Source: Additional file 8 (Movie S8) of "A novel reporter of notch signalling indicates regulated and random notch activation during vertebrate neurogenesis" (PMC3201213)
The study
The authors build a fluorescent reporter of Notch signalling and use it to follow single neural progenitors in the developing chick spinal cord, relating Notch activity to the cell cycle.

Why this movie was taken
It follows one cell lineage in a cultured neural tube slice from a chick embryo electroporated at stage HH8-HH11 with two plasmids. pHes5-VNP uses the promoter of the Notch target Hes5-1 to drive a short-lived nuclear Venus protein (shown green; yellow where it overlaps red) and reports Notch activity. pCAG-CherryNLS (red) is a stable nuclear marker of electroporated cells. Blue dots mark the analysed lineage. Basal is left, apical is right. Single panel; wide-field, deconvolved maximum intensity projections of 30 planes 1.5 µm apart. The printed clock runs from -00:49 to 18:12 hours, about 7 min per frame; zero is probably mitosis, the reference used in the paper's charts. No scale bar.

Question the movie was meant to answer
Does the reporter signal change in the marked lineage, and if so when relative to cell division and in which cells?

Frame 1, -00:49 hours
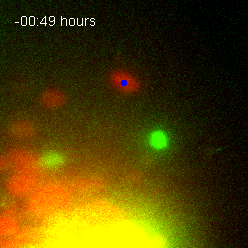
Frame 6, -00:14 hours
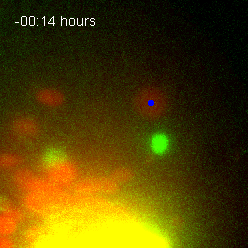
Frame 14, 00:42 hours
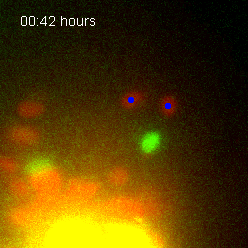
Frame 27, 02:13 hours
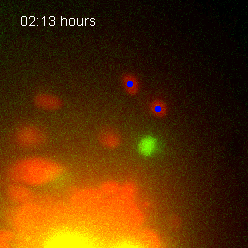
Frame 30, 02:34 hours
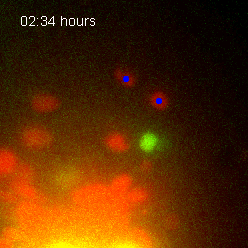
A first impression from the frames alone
Two Notch-reporter episodes within one uninterrupted interphase, the second just before mitosis. Seen: Venus is very strong at the start, falls to a weak residue under Cherry by about 07:14 to 11:19, then rises again from about 13:04 to 14:56 as the nucleus enlarges and elongates, followed by probable envelope breakdown near 15:24 to 15:31. No division is visible in between, so the interphase lasts over 16 hours. Inference: Notch output can shut down and return within one cycle, with the second episode probably in G2. The marked mother, by contrast, was Venus-negative just before dividing, so pre-mitotic Notch state differs between cells.

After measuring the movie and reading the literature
Notch reporter fades, then returns before cell rounding
One unmarked chick spinal cord cell loses most of its Notch-reporter glow over several hours and regains it about two hours before it rounds up; why it faded cannot be settled from this movie, and the paper already states that some cells switch the reporter on again.

What is untested comes first. The movie has no phase marker, no 3D track and no Notch block, and the constant-promoter control lineage is followed only 13 h past division. So G2 and the cause of either change are inferences. The count is one cell in one movie.

What is seen holds up. The unmarked Venus-bright nucleus beside the marked lineage can be followed through all 164 frames, with red and green moving together. It does not divide before 15:24. Venus is bright and partly saturated until about 1.5 h, sits at 30-35 units from 8 to 12.5 h, leaves baseline at 13:25 and peaks near 15 h, 3.8 times above the trough. The trough is a reduction, not "off": 28.7 units against 3.0 in other Cherry nuclei.

The first fall is ambiguous. Cherry climbs about sixfold as Venus falls, as in the constant-promoter control (Fig 7B'), and other Venus signal in the slice also fades over those hours. That favours an electroporation transient. Against it, the cell does not divide, so dilution by division is excluded; it re-expresses later, so the plasmid was not wholly lost; and it fades faster (half-life 1.7 h) than the slice references or the control lineage. I put the transient at about 50% and a true Notch fall at about 35%.

The return is firmer. Venus rises far more than Cherry, so renewed promoter output late in interphase is likely, about 80%. Measurements against it: Cherry area x mean rises 1.6-fold, understated by saturation, and the right daughter switches on within about an hour. A general rise in expression is not excluded.

The full sequence did not repeat convincingly in any of three other movies. S4 has one unmarked nucleus with the late rise only.

"Just before mitosis" is uncertain. At 15:24-15:31 the cell becomes a pale sphere, as in envelope breakdown, but stays undivided for 2 h 41 min, away from the apical side. A stalled mitosis or a dying cell fits as well.

The source paper already says some cells showed reduction followed by renewed activation, and that activation is most frequent before mitosis. This cell appears in Fig 6C and Additional file 7 without a trace. In mouse, endogenous HES5 fluctuates in single progenitors, and that paper notes the plasmid-loss weakness here. What remains new is one unplotted trace and an odd ending: real, ordinary, low interest.

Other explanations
1. True Notch down then up within one interphase (about 35%). For: no division, later re-expression, fall faster than the reference objects. Against: slice-wide fading, the control also falls, and the trough stays about 9-10x the green of other Cherry nuclei, so it is a reduction, not a shut-down.
2. General late-interphase rise in expression or nuclear size, not Notch (about 15% for the second rise). For: Cherry area x mean rises 1.6x, an underestimate because of saturation; the right daughter switches on within about an hour; a short-lived protein responds more than a stable one. Against: 3.8-5.2x Venus. The needed late pCAG-VNP test is missing.
3. Two different cells (below 5%): checks argue against it in projection; no 3D test.
4. Focus or illumination (below 5%): background green does not rise and other Cherry nuclei do not turn green. Wide-field focus shifts do occur for the marked cells.
5. Cherry bleed-through as the trough: rejected.
6. Ending: normal mitosis, stalled or ectopic mitosis, or dying cell cannot be separated. One sphere for 2 h 41 min without division; another Cherry cell rounds for about 40 min (frames 84-90; n = 1).

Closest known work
Nearest, opened: PMC3201213. Same construct, tissue and movie; states off-then-on cells and pre-mitotic onset. Left over: a measured trace of this one unplotted cell, its non-zero trough, and its 2 h 41 min undivided rounding.
PMC6597611 (opened by passage): endogenous Venus::HES5 in mouse spinal cord; dividing progenitors fluctuate over 12-15 h tracks; mean period 3.3 h in oscillating cells; notes plasmid loss in the chick reporter study. Same: HES5 output varies within single cells. Differs: mouse, knock-in, no plasmid transient.
PMC8144840 (search abstract only): HES5 microclusters switching between high and low.
PMC2064965 (search abstract only): Delta-1 in cycling chick spinal cord progenitors.
The zebrafish retina Her4 study is known here only from the source paper's Discussion.

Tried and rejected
Two-cell swap: not supported by centroid offset or dense frames. Cherry bleed-through as the whole trough: rejected. Focus or gain: not supported. S4 as a full repeat: dropped, its first episode is too close to the reference nucleus. Trackers that failed and were not used: first main-movie tracker lost the cell at frame 85; S4 and S10 blob trackers jumped between objects, so unmarked S10 cells were not measured. The upper-left reference trace is contaminated by the tracked cell after about 15 h. Half-lives are rough, since display values saturate and include out-of-focus light.

